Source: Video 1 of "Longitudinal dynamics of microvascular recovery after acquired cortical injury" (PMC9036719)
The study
The authors injure a small area of mouse cortex, by controlled cortical impact (contusion) or by aspiration, and image the blood vessels there repeatedly in living animals for weeks.

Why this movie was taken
It is the contusion example of head-mounted miniscope imaging through a GRIN lens implanted at the injury site immediately after the impact. Miniscope mice were Tie2-Cre; Ai9 (tdTomato in endothelial cells), but this movie is greyscale; the signal is most likely FITC-dextran injected into the tail vein, which labels blood plasma, so unlabelled red cells appear dark. Three panels, left to right, are labelled 2, 6 and 22 dpi (days post injury); they are probably the same mouse and field of view, though the caption does not say so. The miniscope field is about 700 × 450 µm, recorded at 60 Hz; playback speed and the animal's state (anaesthetised or awake) are not stated. No scale bar or running clock.

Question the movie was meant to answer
What do the perfused vessels and the blood flow in them look like at the injury site on each of these days?

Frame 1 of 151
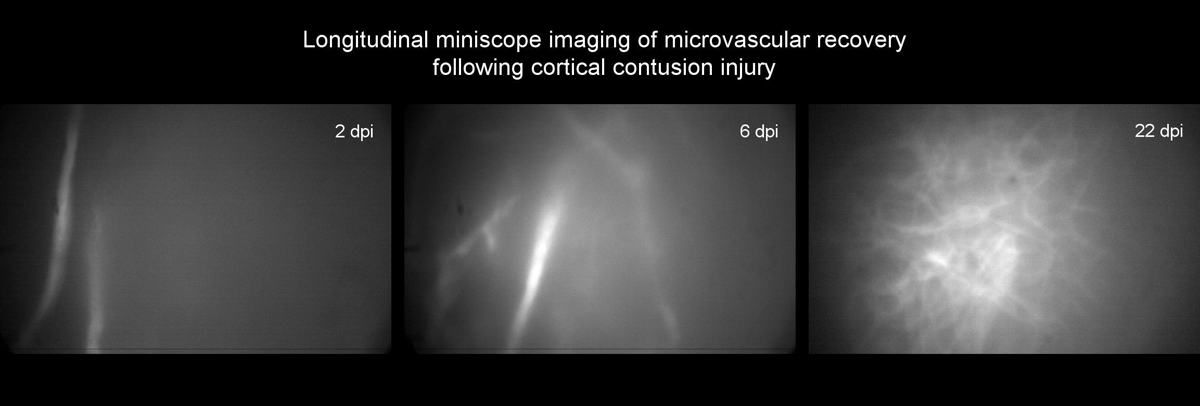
Cortex stores almost no fuel, so its neurons depend on a continuous capillary bed, fed by arterioles and drained by venules, whose endothelium forms the blood-brain barrier. A contusion shears and clots these vessels, and tissue that loses perfusion dies or becomes hypoxic. In other cortical injuries VEGF rises as new vessels form (PMC6479775), and surviving endothelial cells sprout, join and open new lumens. The tracer, most likely FITC-dextran in plasma, reports vessels that plasma reaches; red cells exclude it, so moving dark and bright stretches should reveal flow once the movie runs.

At 2 dpi the injury site is nearly without resolvable perfused vessels: only two long, unbranched vessels fill along one side, probably surviving arterioles or venules, since they are wider than capillaries even allowing for blur, about 17 µm for the outer one and 30 µm for the inner one. The haze elsewhere could be leaked dextran or out-of-focus fluorescence. By 6 dpi more vessels carry plasma, including a wide, bright trunk, a thinner branched one and fainter ones beyond, through either reopening or new growth. At 22 dpi a dense, tangled network fills the centre, with branches radiating outward and overlapping in depth, which fits extensive revascularisation if this is the same site. A still frame shows filling, but not yet whether blood is moving.

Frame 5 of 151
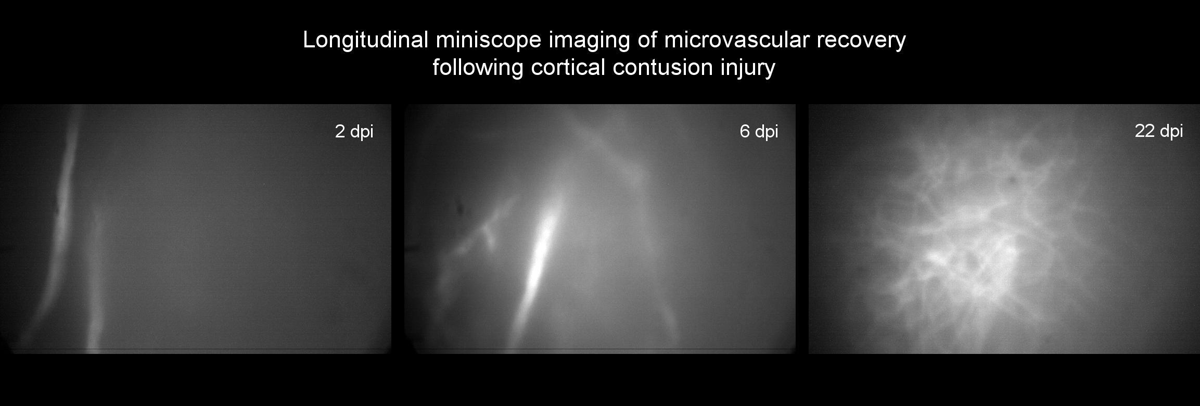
Blood is moving at all three ages, because stretches richer in plasma or in red cells slide along vessels whose layout holds. At 2 dpi the two vessels run in opposite directions. In the outer one a bright stretch sweeps toward the straight end within a few frames, at very roughly 100 µm or more per frame, while dark and bright stretches creep along the inner one toward the field's edge at about 15 µm per frame. Arterioles carry blood much faster than venules in mouse cortex (PMC9191662), so the outer vessel is probably an arteriole and the inner a venule. The dark speck on the outer vessel recurs at the same place at 6 dpi, so it is probably on the optics, not a stalled cell.

At 22 dpi a short segment at the edge of the dense core starts bright, dims by the next frame and flickers again, and the branch leading outward from it brightens just as it first dims. That order fits a plasma-rich stretch passing outward. At 6 dpi faint stripes move along the dim vessel beyond the trunk, while the trunk brightens all along its length.

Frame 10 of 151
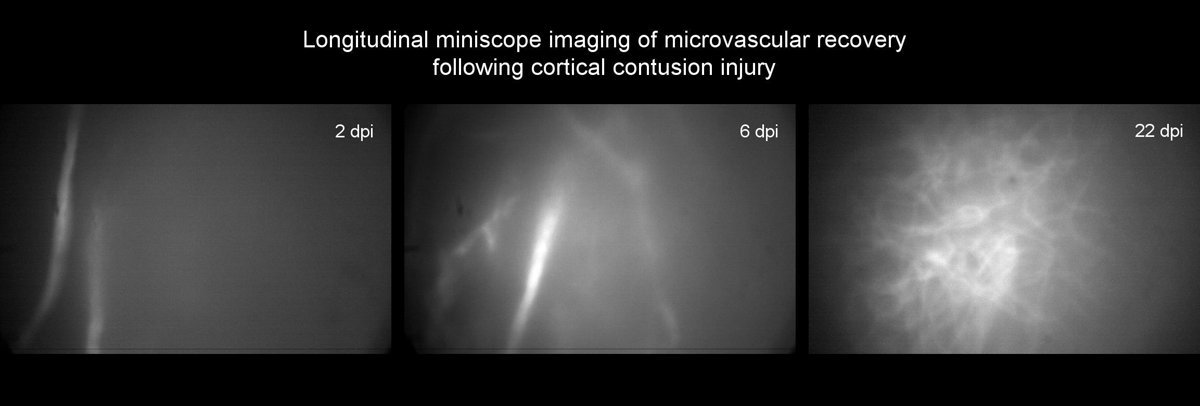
At 22 dpi blood flows into the oval patch just beyond the dense core and divides around it. A plasma-rich stretch approaches along the vessel on the core side, then lights the patch's rim as a ring about 40 µm across while its centre stays darker. Both sides of the ring brighten together, so it is most likely an open vessel loop around a small island of tissue, a layout that immature networks often show before pruning, though two vessels crossing in depth would look similar. A focus shift would not deliver brightness along one vessel and then into the next.

The short segment at the core's edge varies from frame to frame around its usual brightness, as expected if red-cell content changes quickly there.

At 2 dpi red-cell-rich blood keeps moving along the inner vessel toward the field's edge at about 15 µm per frame, and at 6 dpi stripes advance along the dim vessel at about 30 to 35 µm per frame, so both beds are perfused.

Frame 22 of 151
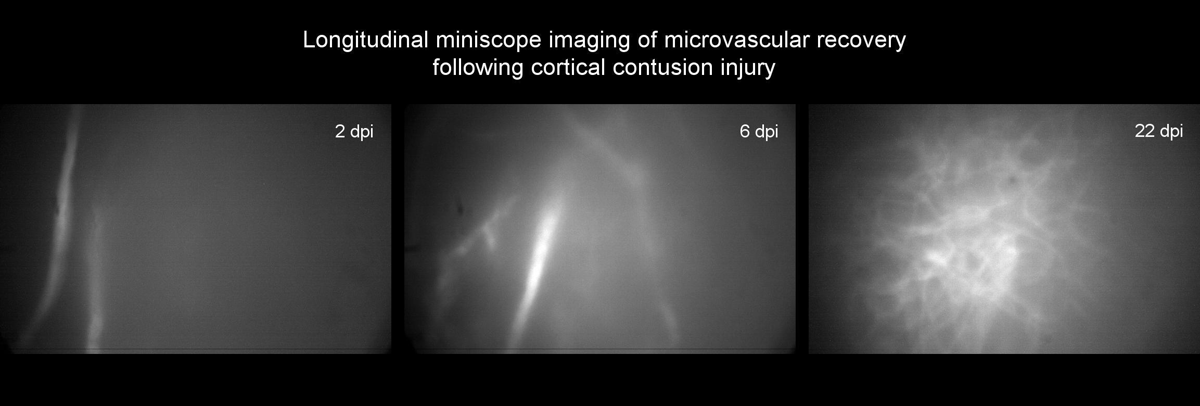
At 22 dpi the plasma-rich stretch leaves the loop and travels out along the vessel beside it. It fills that vessel one frame after leaving the loop, brightening it by about 7%, reaches its far part in the next and is gone from the network's margin soon after, with a darker, red-cell-rich stretch following behind. Blood therefore runs from the core side, through the loop and toward the margin, at about 55–65 µm per frame, or roughly 3.5 mm/s if successive frames are 1/60 s apart. The loop then looks evenly filled, probably because blur hides its centre when both arms carry similar blood.

A few frames later a smaller bright stretch runs along a thin vessel near the network's margin at about 35 µm per frame. The dark gap inside the core, roughly 20–25 µm across, persists while the vessels around it stay filled, so it is probably another tissue island.

At 2 dpi dark and bright stretches keep sliding along the inner vessel, and at 6 dpi stripes keep moving along the dim vessel.

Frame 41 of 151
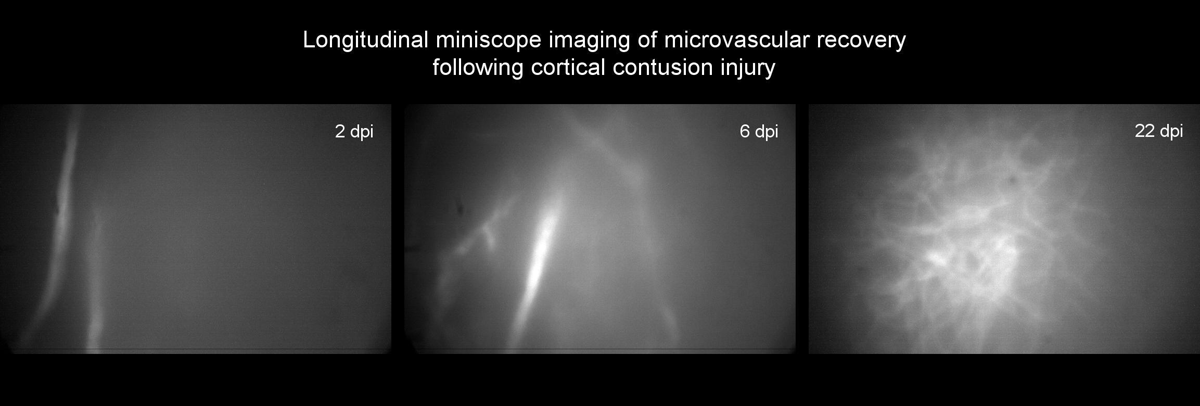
At 22 dpi blood keeps running through the new network while its layout holds. Vessels over the core brighten for a frame or two as plasma-rich stretches pass, and the short segment at the core's edge dims for about three frames late in the interval, then recovers, without the core as a whole blurring. Red-cell-rich blood passing through the segment explains this best, since a focus shift should change its neighbours too.

The core's gap stays dark throughout, which supports an island of tissue between vessels. An island that narrow would lie well within the distance oxygen usually diffuses from a perfused capillary, so its cells are probably supplied.

At 2 dpi a long dark stretch enters the inner vessel late in the interval and advances at about 13 µm per frame. At 6 dpi the trunk and thin branched vessel pulse together about every seven frames, and stripes travel along the dim vessel. The trunk's tapered end is fixed, so it probably marks the vessel leaving the focal plane.

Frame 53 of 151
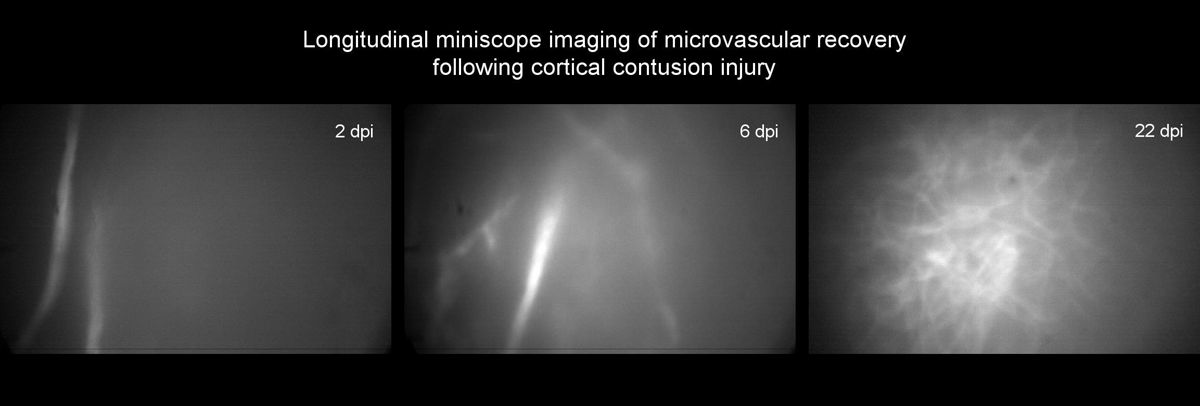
Blood continues to move at all three ages, although the vessels keep their layout and plasma filling. At 2 dpi a dark, red-cell-rich stretch travels down the inner vessel and reaches the field's edge at about 15 µm per frame, with brighter stretches behind it. At 6 dpi the dim vessel carries stripes in one direction, and a compact dark body appears on the upper arm of the thin branched vessel by the end. Its later path should show whether it is carried in blood.

At 22 dpi vessels low in the core darken by about 4% for a frame or two near the end, and the oval loop becomes slightly dimmer, while the core's dark gap stays unfilled. In a dense bed many red cells overlap in depth, so changes average to a few percent and look steady by eye.

The small dark spot above the core stays fixed, so it is not a travelling red cell; debris on the optics is likelier.

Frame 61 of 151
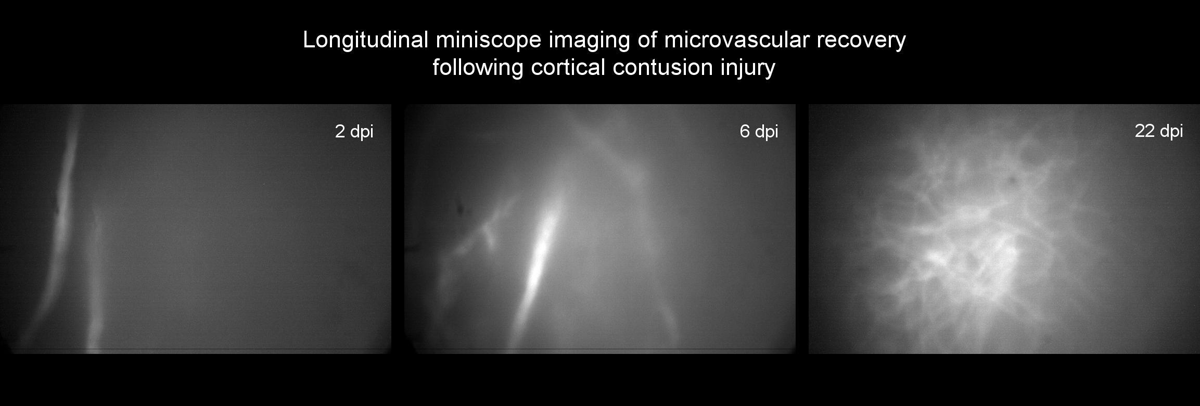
At 6 dpi a dark body is carried along the thin branched vessel. It moves down the upper arm, swings past the mouth of the side twig and continues along the oblique arm toward the junction at the vessel's far end, at about 12 µm per frame. It is probably a clump of red cells or a white cell excluding the tracer. In the short arm on the other side of that junction, dark and bright stretches move the opposite way, also toward the junction. Two streams that meet are typical of a draining vessel, so this is probably a venule whose outflow leaves the focal plane.

The new network at 22 dpi holds its layout. The short segment at the core's edge is a little brighter toward mid-interval and back to its usual level by the end, which fits changing red-cell content in flowing blood.

At 2 dpi the inner vessel keeps carrying blood toward the field's edge at about 15 µm per frame.

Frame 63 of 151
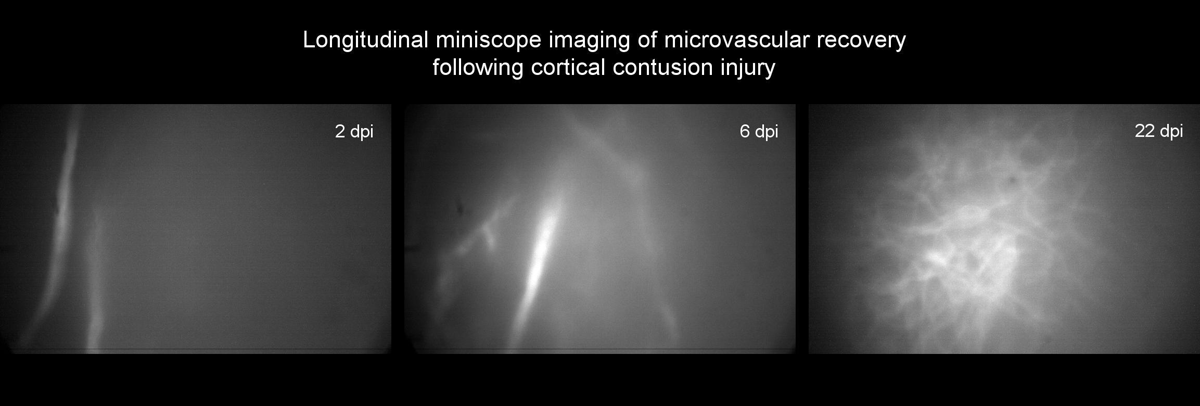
At 6 dpi the dark body moves on along the oblique arm of the thin branched vessel, closer to the junction, so the blood carrying it is still flowing. The inner vessel at 2 dpi also shifts its dark and bright stretches by about 15 µm per frame toward the field's edge.

The new network at 22 dpi keeps its layout, and its vessels stay filled with plasma over these few frames. The oval loop beyond the core becomes a little brighter across its centre, so its ring is less distinct. Both arms probably carry similar, plasma-rich blood now, and blur then fills the centre. A few core vessels brighten or darken by up to about 3% in single frames, which fits passing blood.

The core's dark gap persists.

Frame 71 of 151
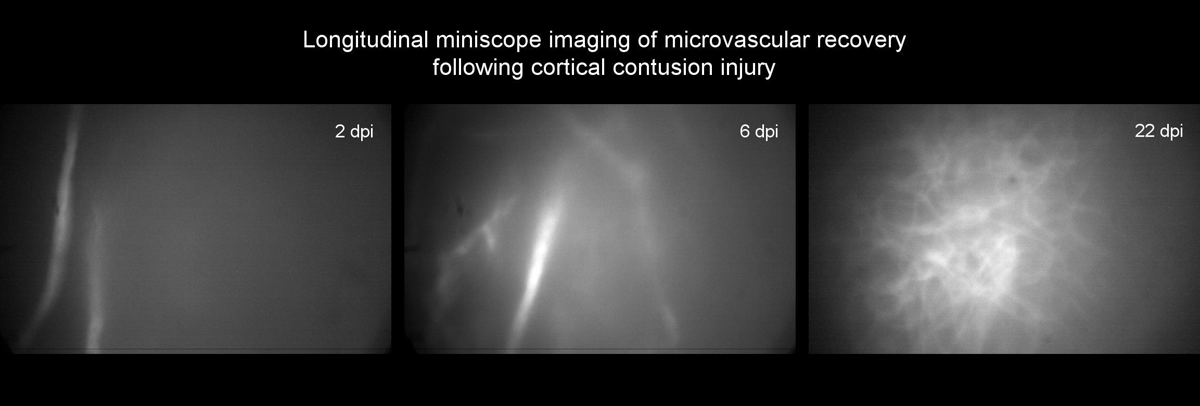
At 6 dpi the dark body reaches the junction of the thin branched vessel and fades there within a few frames, as expected if the blood turns out of the focal plane. From the other side, stretches of blood still run toward the same junction, which strengthens the reading of a draining vessel.

At 22 dpi the short segment at the core's edge dims sharply in the last frame, having been bright just before. The core's dark gap does not become shallower with it; its contrast is if anything high in that frame. General blur is therefore a poor explanation, and red-cell-rich blood entering the segment a better one. In the same frames a plasma-rich stretch runs along the thin vessel near the network's margin, so flow is visible there too.

At 2 dpi a dark stretch enters the inner vessel and advances toward the field's edge at about 15 µm per frame.

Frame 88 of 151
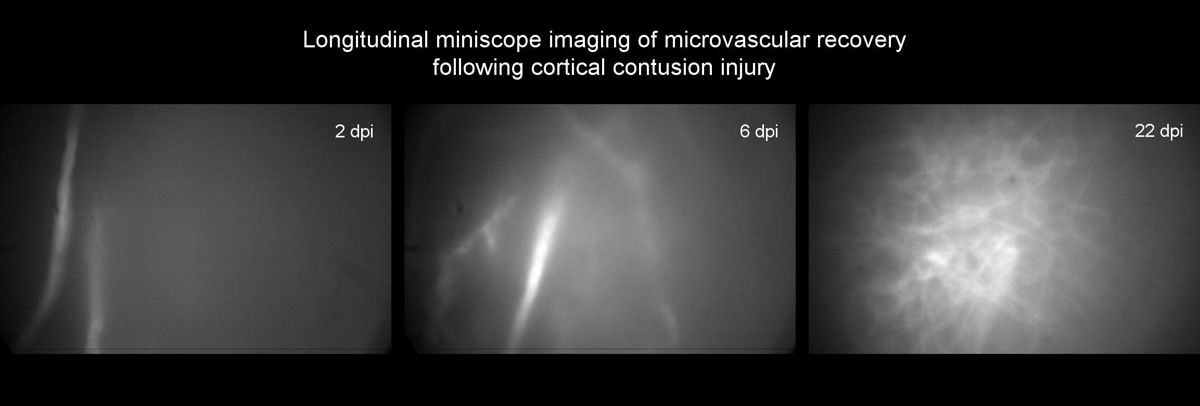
The new network at 22 dpi keeps its lumens open, and the blood in the short segment at the core's edge becomes richer in plasma for a while. The segment recovers at once from its dimming, varies, and is brighter than usual in nearly every frame of the later part. The core's dark gap keeps no matching rhythm, so the vessel drifting into focus is less likely than a change in red-cell content. Early on, the plasma-rich stretch in the thin vessel near the margin finishes its run.

At 2 dpi a long dark stretch crosses the inner vessel and leaves at the field's edge at about 13 µm per frame. At 6 dpi the short arm of the thin branched vessel carries strong dark and bright stretches toward its junction at about 12 µm per frame, and stripes move along the dim vessel at about 30 µm per frame. All three sites are therefore perfused.

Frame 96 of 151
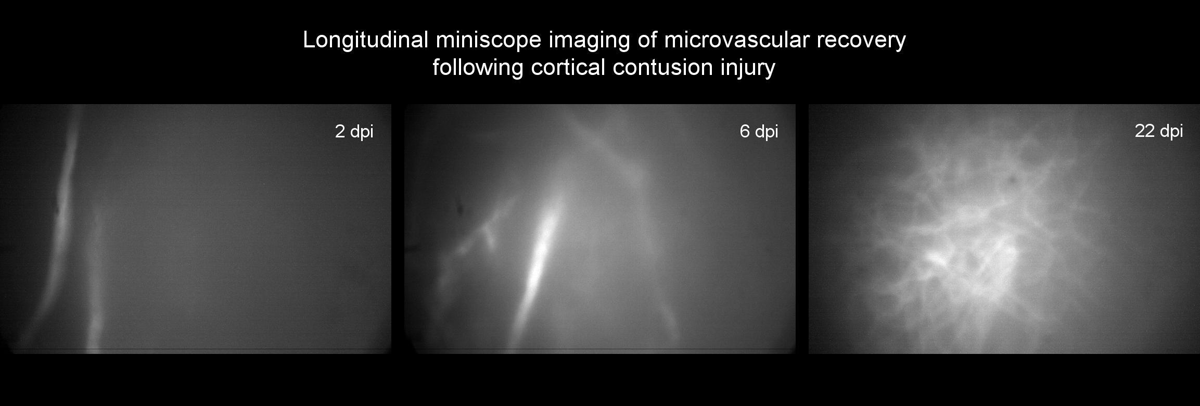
The new network at 22 dpi keeps its vessels open and perfused. The short segment at the core's edge begins brighter than usual and settles near its average, with frame-to-frame changes of the size expected from passing red cells. Single core vessels brighten or darken by 3–4% for a frame.

The stable layout also shows that vessel spacing is uneven. A rounded dark area near the network's margin, about 45 µm in its longer dimension and bordered by filled branches, stays unfilled, as does the smaller gap in the core. The marginal area is probably tissue between vessels, with coverage thinner there than at the centre, although vessels below the focal plane could still supply it.

At 2 dpi the inner vessel carries blood on toward the field's edge at about 13 µm per frame. At 6 dpi stripes advance along the dim vessel at about 30 µm per frame, and the trunk keeps pulsing.

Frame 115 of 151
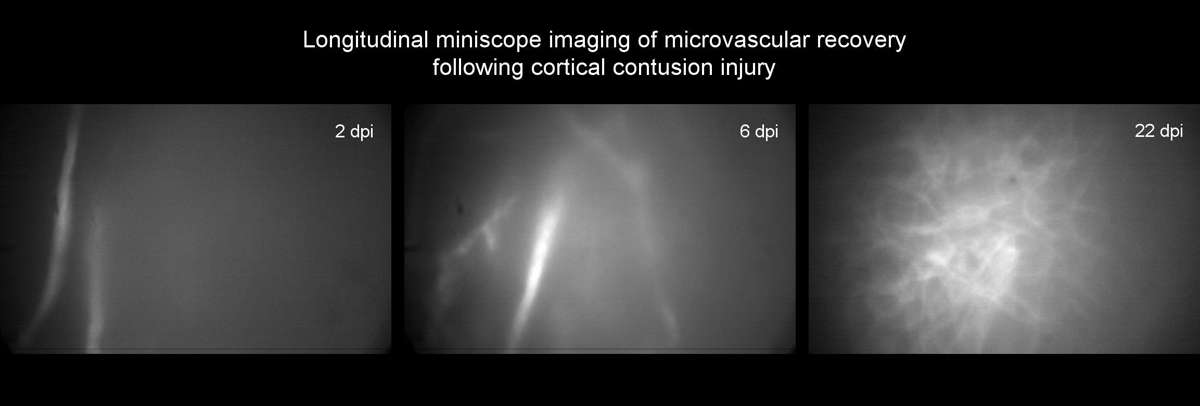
The new network at 22 dpi stays perfused, and red-cell-rich blood darkens the short segment at the core's edge late in the interval. The segment and branches joined to it go dark together for about one frame, tracing the vessels' own outline, then begin to recover. The core's dark gap does not become shallower at the same time, so this is not simple blur. Earlier, a plasma-rich stretch lights a forked vessel low in the core for a frame.

At 2 dpi a dark stretch enters the inner vessel and crosses it toward the field's edge at about 11 µm per frame, slightly slower than before. The outer vessel shifts sideways by less than half a micrometre for a few frames, so the tissue does move slightly, but far too little to mimic this travel. At 6 dpi stripes keep moving along the dim vessel and the short arm of the thin branched vessel.

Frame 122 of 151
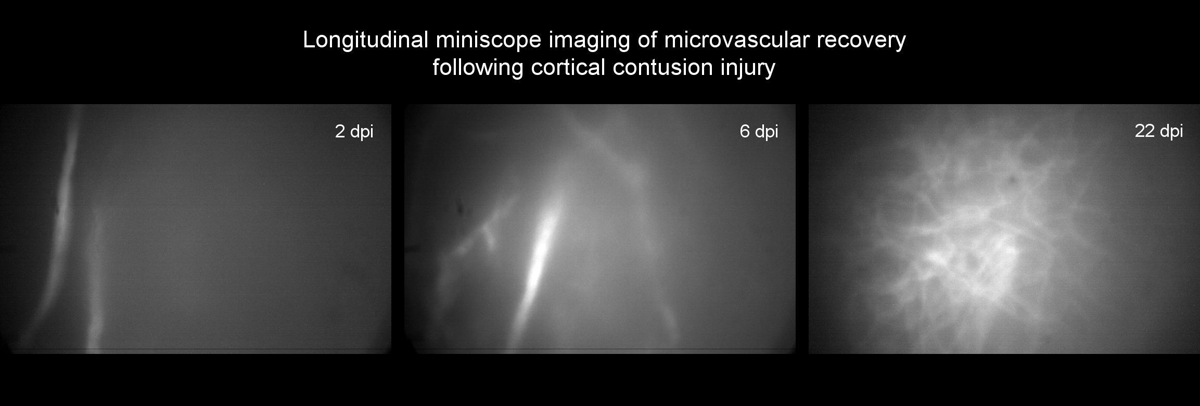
At 22 dpi a train of plasma-rich and red-cell-rich stretches runs along the thin vessel near the network's margin. Bright and dark slugs follow one another in the same direction at about 35 µm per frame, the brightest about 7% above the vessel's usual level. This is the clearest flow in the network here, and the alternation suggests that plasma and red cells are unevenly shared at branch points upstream.

The short segment at the core's edge brightens and dims within single frames, while the core's dark gap stays unfilled. No lumen closes or loses its plasma, and the quick changes fit passing red cells.

At 2 dpi blood moves on along the inner vessel toward the field's edge at about 10 µm per frame, and at 6 dpi the short arm of the thin branched vessel carries blood toward its junction.

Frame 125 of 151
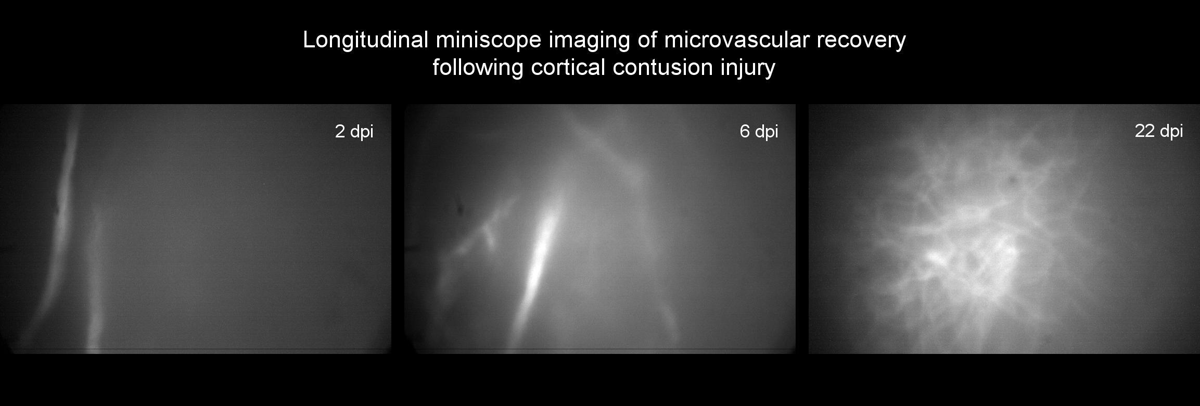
At 22 dpi the train of plasma-rich and red-cell-rich stretches continues along the thin vessel near the margin, with another bright slug passing before it quiets. A dark stretch then crosses a neighbouring vessel. Because each slug moves along one vessel and leaves its neighbours unchanged, blood flow explains it and tissue movement does not.

The oval loop's rim is distinct at the start and less so at the end, and the core's gap remains unfilled. These two do not change together reliably, so they are no evidence for a shift between depths. The short segment at the core's edge ends brighter than it began, consistent with a more plasma-rich moment.

At 2 dpi the inner vessel's dark and bright stretches keep moving toward the field's edge, and at 6 dpi blood still runs toward the junction of the thin branched vessel.

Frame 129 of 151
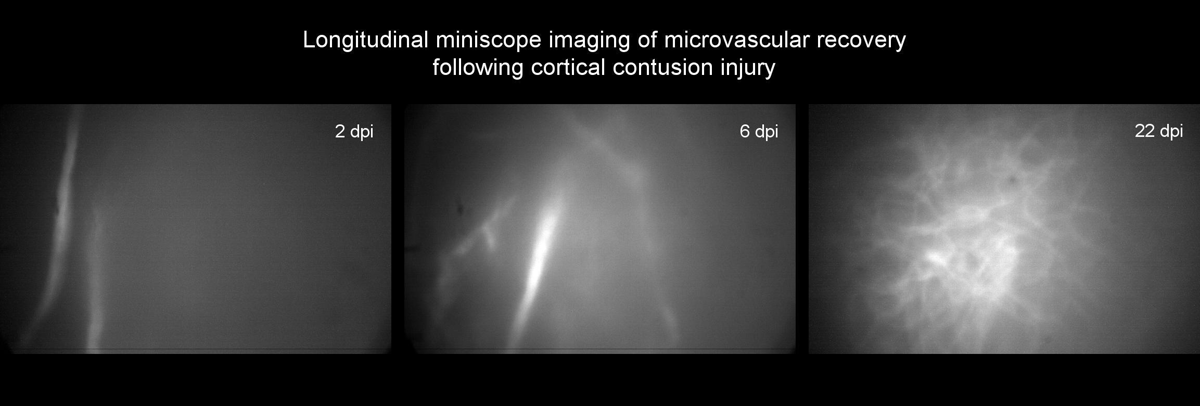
At 6 dpi the wide trunk pulses: it dips slightly, then brightens along its whole visible length by the last frame, one beat of a rhythm that has recurred about every seven frames. The thin branched vessel pulses by a similar fraction, about 0.5%, the haze close to them less, and the distant haze hardly at all, so illumination is not the cause. If successive frames are 1/60 s apart, the rhythm is about 8 per second, close to the awake mouse heart rate of 8–11 Hz (PMC12822393), so it is probably the heartbeat changing vessel size, blood content or depth. The brightest part of the lumen is close to saturation, which could hide red cells, and no reliable direction can be given for the trunk.

At 22 dpi more bright slugs pass along the thin vessel near the margin, and at 2 dpi blood keeps moving along the inner vessel.

